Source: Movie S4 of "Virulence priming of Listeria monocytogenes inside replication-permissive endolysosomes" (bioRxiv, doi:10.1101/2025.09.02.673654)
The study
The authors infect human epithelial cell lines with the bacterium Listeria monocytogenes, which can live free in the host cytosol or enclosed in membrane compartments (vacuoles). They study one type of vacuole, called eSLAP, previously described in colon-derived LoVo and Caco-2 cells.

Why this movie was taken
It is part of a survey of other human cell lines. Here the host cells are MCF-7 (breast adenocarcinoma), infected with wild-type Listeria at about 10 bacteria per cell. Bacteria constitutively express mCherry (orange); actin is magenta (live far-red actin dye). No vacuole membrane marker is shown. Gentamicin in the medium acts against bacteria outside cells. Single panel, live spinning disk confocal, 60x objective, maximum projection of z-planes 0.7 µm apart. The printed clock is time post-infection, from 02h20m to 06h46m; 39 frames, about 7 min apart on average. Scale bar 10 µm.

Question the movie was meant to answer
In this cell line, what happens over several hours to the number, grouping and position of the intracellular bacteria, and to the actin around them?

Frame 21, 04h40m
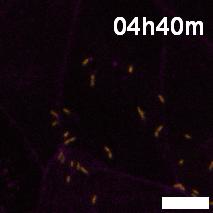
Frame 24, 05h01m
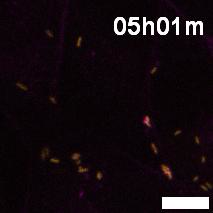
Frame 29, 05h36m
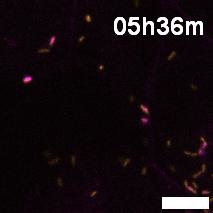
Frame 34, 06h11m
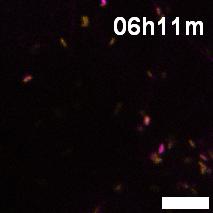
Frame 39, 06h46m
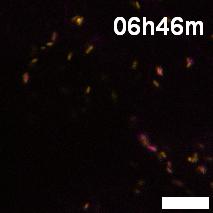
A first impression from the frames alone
Brief mCherry rosette, string and loop suggest fast motion that may not be actin-driven. Seen: a speckled rosette about 3 µm wide at 6h18m, a string over 5 µm at 6h25m and a broken loop about 7 to 8 µm across at 6h32m, which partly surrounds the compact body. Rosette and string are gone one frame later and none has clear actin. Inference: one or a few moving bacteria are repeated across focal planes. A full loop has a circumference above 20 µm, and typical comet-tail speeds are a fraction of a µm per second, so if the z-stack takes only seconds ActA motility by a single bacterium would be too slow. The forms also differ: the rosette looks like confined jiggling, the string like a straight run, the loop like circling. Bacteria loose in a fluid-filled space, in a spacious vacuole or above the cells, flagellar swimming, or several bacteria on a vacuole rim would each fit part of this. This weakens the earlier ActA reading.

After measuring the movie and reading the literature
Brief bacterial rosette, string and loop, cause unresolved
Late in one infection movie, Listeria with little visible actin appear as a rosette, a string and a broken loop in three successive pictures, which could be a few bacteria moving while the focus was stepped or several bacteria caught in passing, and nothing shows a motion other than actin-driven or passive.

What is untested comes first. Whether the specks are the same bacteria repeated needs single focal planes with times; what moves them needs mutants. Neither is available, so this report settles the shapes, not their cause.

The shapes are real: 3 forms in 3 consecutive frames of 39, in one area. A speckled rosette of 3.5 by 2.3 µm at 06h18, a bent string of 6.9 µm at 06h25, and a broken arc of 15.6 µm around three sides of the compact body at 06h32. Rosette and string vanish by the next frame; three rods remain where the loop was. The rosette and loop have about as little magenta as the bare compact body or slightly more; the string has more and overlaps actin-positive bodies at its upper end.

The first reader inferred one or a few bacteria repeated across planes and too fast for actin. The mCherry sums are worth about 4, 2 and 8 rods. That cannot tell several bacteria from a few repeated, but with several no single one must cover 15 µm. Published ActA speeds near 0.1 µm/s then exclude little, as the stack's duration is not given. Scant actin is no argument either: in frames 14-22, 82% of 62 actin-low objects have nothing within 1 µm one frame later, against 0 of 10 objects early on, when most bacteria sat in vacuoles. Focus loss and missed detections inflate that figure.

Similar swarms occur in LS174T, by eye in 10 of 31 frames, and in no other of the 5 movies clearly. There, one streak in frame 24 looks like a single smeared rod: 2.84 µm long, where 1.5% of 269 reference objects exceed 2.4 µm, peak at the 10th percentile, sum 1.19 rods. The other pieces are mixed. In the main movie the blur test went against me: all 3 forms have peaks within the range of ordinary rods.

So I put movement during the stack at about 50% and several bacteria simply caught in passing at 40%. Swimming is unlikely: cultures were grown at 37 °C, where Listeria represses flagella, though this strain was not checked.

The paper and its PDF do not discuss the forms, and Fig S1 stops at 03h44 for MCF-7. The same group earlier noted that cytosolic bacteria move very fast compared with those in eSLAPs. What remains is a caution about maximum projections of moving bacteria.

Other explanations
1. Several real bacteria side by side, in a chain, or on a vacuole rim, caught in passing without repeats: 40%. For: sums of 2-8 rods, ordinary brightness in 3 of 3 forms, three rods still there in frame 38. Against: one-frame life, the S3 streak. 2. ActA as the driver (compatible with either): open. In frames 14-22, 82% of 62 actin-low objects have no object within 1 µm in the next frame, against 0 of 10 objects (6 actin-low) in frames 1-5; so little visible actin does not rule ActA out. This nearest-neighbour measure also counts missed detections and focus loss, and frames 1-5 hold mostly eSLAPs. Against: no tail seen; at 0.07-0.1 µm/s one bacterium needs about 150-220 s for 15.6 µm. That argues only against one bacterium drawing the whole arc in a short stack, whose length is not given. 3. Thermal jiggling or drift in thin fluid, a dead or thinned cell, or above the cells: open driver; late actin no longer shows borders well enough to place the forms. 4. Flagellar swimming: about 3%; cultures grown at 37 °C, where Listeria represses flagella, though LL195 was not checked. 5. Compression, splice or noise alone: under 5%.

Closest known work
Nearest opened: PMC7580998, same group, strain and method, which states that cytosolic bacteria moved 'very fast' compared with those in eSLAPs. Same: fast loose bacteria beside slow vacuoles. Left over here: only the projected shapes, in MCF-7 and LS174T; the passages read mention none. PMC2699634 (opened): ActA-driven speeds 0.073 and 0.093 µm/s. PMC3150276 (opened): Listeria non-flagellated at 37 °C. PMC8746789 and PMC5708623: search listing only. Other searches listed no report of these forms.

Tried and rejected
One-frame cluster detector: found frame 35, but also the eSLAP burst at frame 14, and missed S3 frame 20; used only to choose where to look. Displaced-magenta test: contaminated by neighbours and compression. Displacement script failed, repaired. Motion-blur test in S3: one clear smeared streak, otherwise mixed; in the main movie peaks are ordinary. My first draft called the string thinner and dimmer than rods; it is within the brightness range and that claim is withdrawn. Single-bacterium speed: rejected, stack time unknown.

